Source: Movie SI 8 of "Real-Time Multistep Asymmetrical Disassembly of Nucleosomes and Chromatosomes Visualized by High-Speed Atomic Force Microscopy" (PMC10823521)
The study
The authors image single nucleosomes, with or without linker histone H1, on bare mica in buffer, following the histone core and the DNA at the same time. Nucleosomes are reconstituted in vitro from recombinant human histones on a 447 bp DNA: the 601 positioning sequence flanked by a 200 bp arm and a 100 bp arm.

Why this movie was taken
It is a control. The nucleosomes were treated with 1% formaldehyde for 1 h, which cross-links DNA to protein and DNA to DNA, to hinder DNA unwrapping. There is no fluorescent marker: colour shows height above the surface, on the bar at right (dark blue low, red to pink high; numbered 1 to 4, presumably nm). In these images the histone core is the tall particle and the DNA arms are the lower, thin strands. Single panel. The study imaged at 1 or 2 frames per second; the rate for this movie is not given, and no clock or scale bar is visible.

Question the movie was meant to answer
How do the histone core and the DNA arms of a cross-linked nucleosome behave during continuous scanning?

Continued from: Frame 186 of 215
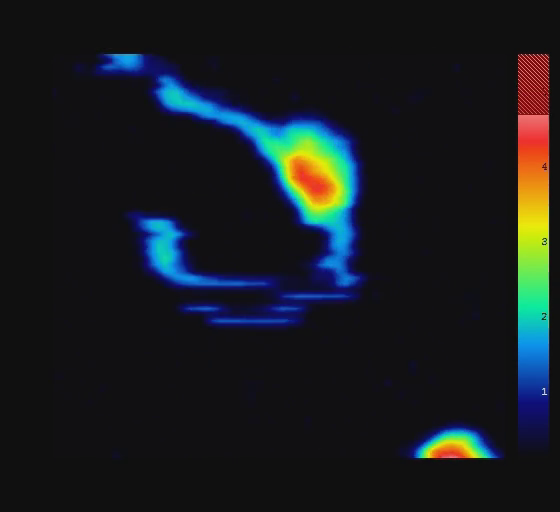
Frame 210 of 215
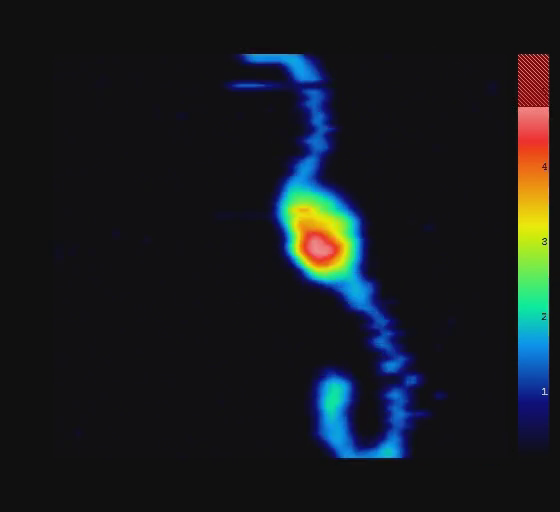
The cross-linked nucleosome's long arm makes its widest excursions yet without visible large-scale unwrapping. It first joins into a smooth U, then breaks up as its end curls back against the octamer, once appearing to touch it. Positively charged histone tails could briefly hold DNA there, but the end soon leaves and the arm unfurls into a hook on the far side from the short arm. There its end gathers into a knob of about 2.8 nm, then in the next image the arm's outer part folds back onto itself as a small closed loop, which is open again one image later. The junction is no taller than single duplex, so the strands probably touch side by side or were caught moving rather than stacked. The end lengthens again afterward, so knob and thin end are reversible states, suiting folded or flexible DNA.

The short arm divides at the core's shoulder, probably because it jumped mid-scan, then swings and scatters before pointing away again. When both arms are nearly continuous the short one is still about 0.6 of the long one, so their proportions have not changed, though slight unwrapping could escape notice.

The octamer stays mostly near 4.6 nm, with one image at about 5.1 nm. The neighbouring particle's peak reaches above 5 nm here, so a lasting change in tip force is a weaker explanation for the lower core than a lasting tilt. In the last image the core, the long arm's hook and the now-absent neighbour have shifted together, so this is field drift rather than sliding.

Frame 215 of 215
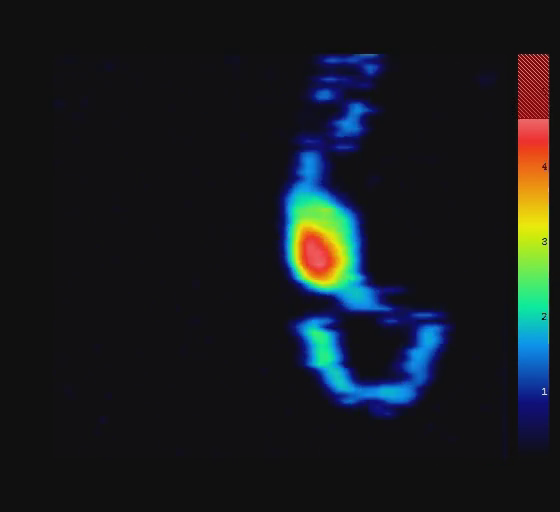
The long arm again closes on itself and reopens, while the cross-linked core keeps its form to the end. The arm's thick end first wriggles, then meets its own middle, closing a loop. Such a tight loop is costly for stiff duplex, so mica contacts probably help hold it. The junction is only about 2 nm high, so the strands touch rather than stack, and it is open again one image later: this is transient contact rather than a new DNA–DNA cross-link. The end then gathers into a knob near 3 nm before stretching out again beneath the core, so it keeps passing between compact and extended states; flexible or folded DNA still fits, without excluding protein.

The short arm straightens, swings toward the other side and scatters. Core and arms shift together and return, most simply field drift.

The octamer ends near 4.6 nm. Its height did not only flicker: it sat near 5 nm, dropped with the sideways jump, regained 5 nm after the move back, and has stayed lower since the streaked image. Overall the movie shows mobile linkers, a core that occasionally shifts or tilts, and no visible large-scale unwrapping, consistent with effective cross-linking, though slight opening could escape notice.

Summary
In a nucleosome, about 147 bp of DNA wraps a histone octamer through contacts that normally break and re-form from the DNA ends inward. Formaldehyde should lock this wrapped DNA while leaving the linkers free, and the movie fits that. The octamer stays compact, with the DNA still attached, through all 215 frames (about 2–4 minutes if taken at 1–2 frames per second).

The long arm hooks, straightens (by frame 34), bows (40) and roams (52), pausing wherever its end briefly sticks to the mica. In frame 77 the core jumps sideways by well over half its width, caught within one scan and probably pushed by the tip; its peak falls from about 5 to about 4.4 nm. At 128–130 it steps part of the way back and its height briefly recovers, then climbs to about 5 nm by 150. At 179 it drops again to about 4.6 nm and stays there. The short arm's tip holds for most of the first 160 frames, releases at 161, and then swings widely. The long arm briefly closes into a loop twice (208 and 212). The arms probably move by thermal motion, with some pushing from the tip.

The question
The movie answers partly. The arms are clearly mobile: frames 1, 52, 114, 166 and 215 show very different arm courses from the same core. The core is more stable but not immobile: it moves clearly at 77 and 128–130, and its usual height switches between about 5 and 4.4–4.6 nm. I saw no large-scale unwrapping. Where the long arm can be traced whole, its length varies by only about 7% with no growth, which suits effective cross-linking. For comparison, an apparently untreated nucleosome in another of the study's movies loses height in lasting steps, from 5.0 to 3.9, 3.1 and then about 2.4 nm; the changes here are smaller and at least once reversible. Broken arm traces could hide slight unwrapping or sliding along the DNA, and drift and tip force complicate core motion. One cross-linked molecule cannot show that cross-linking caused the stability.

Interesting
1. The long arm's end carries a thickening, usually 2–3 nm high, that travels with it and repeatedly gathers and stretches (frames 1, 114, 207, 215). It may be folded, cross-linked DNA or a stray bound histone; I moderately favour DNA. The short arm traces about 0.6 of the long arm rather than half, as expected if the thickening hides some DNA, though slight unwrapping beside the short arm would look similar. Cross-linked DNA without histones, and protease-treated samples, would separate these.

2. After frame 130 the core has a lower shoulder that turns with the short arm (clear at 166). It is probably exiting DNA, exposed by tilt or slight opening on one side; I am fairly confident of the DNA, but not of opening. FRET pairs at each DNA end, compared with simulated AFM images of tilted nucleosomes, could test this.

3. The core's height fell with its jump at 77 and rose with its step back at 128–130, with no clear long-arm gain. It may have tilted or rolled on the mica rather than slid along DNA or lost histones; my confidence is moderate. The drop at 179, which did not reverse, is less certain, though the neighbouring particle later reached above 5 nm, which argues against a lasting force change. Faster scans at several tip forces, measuring both arms, would help distinguish these.

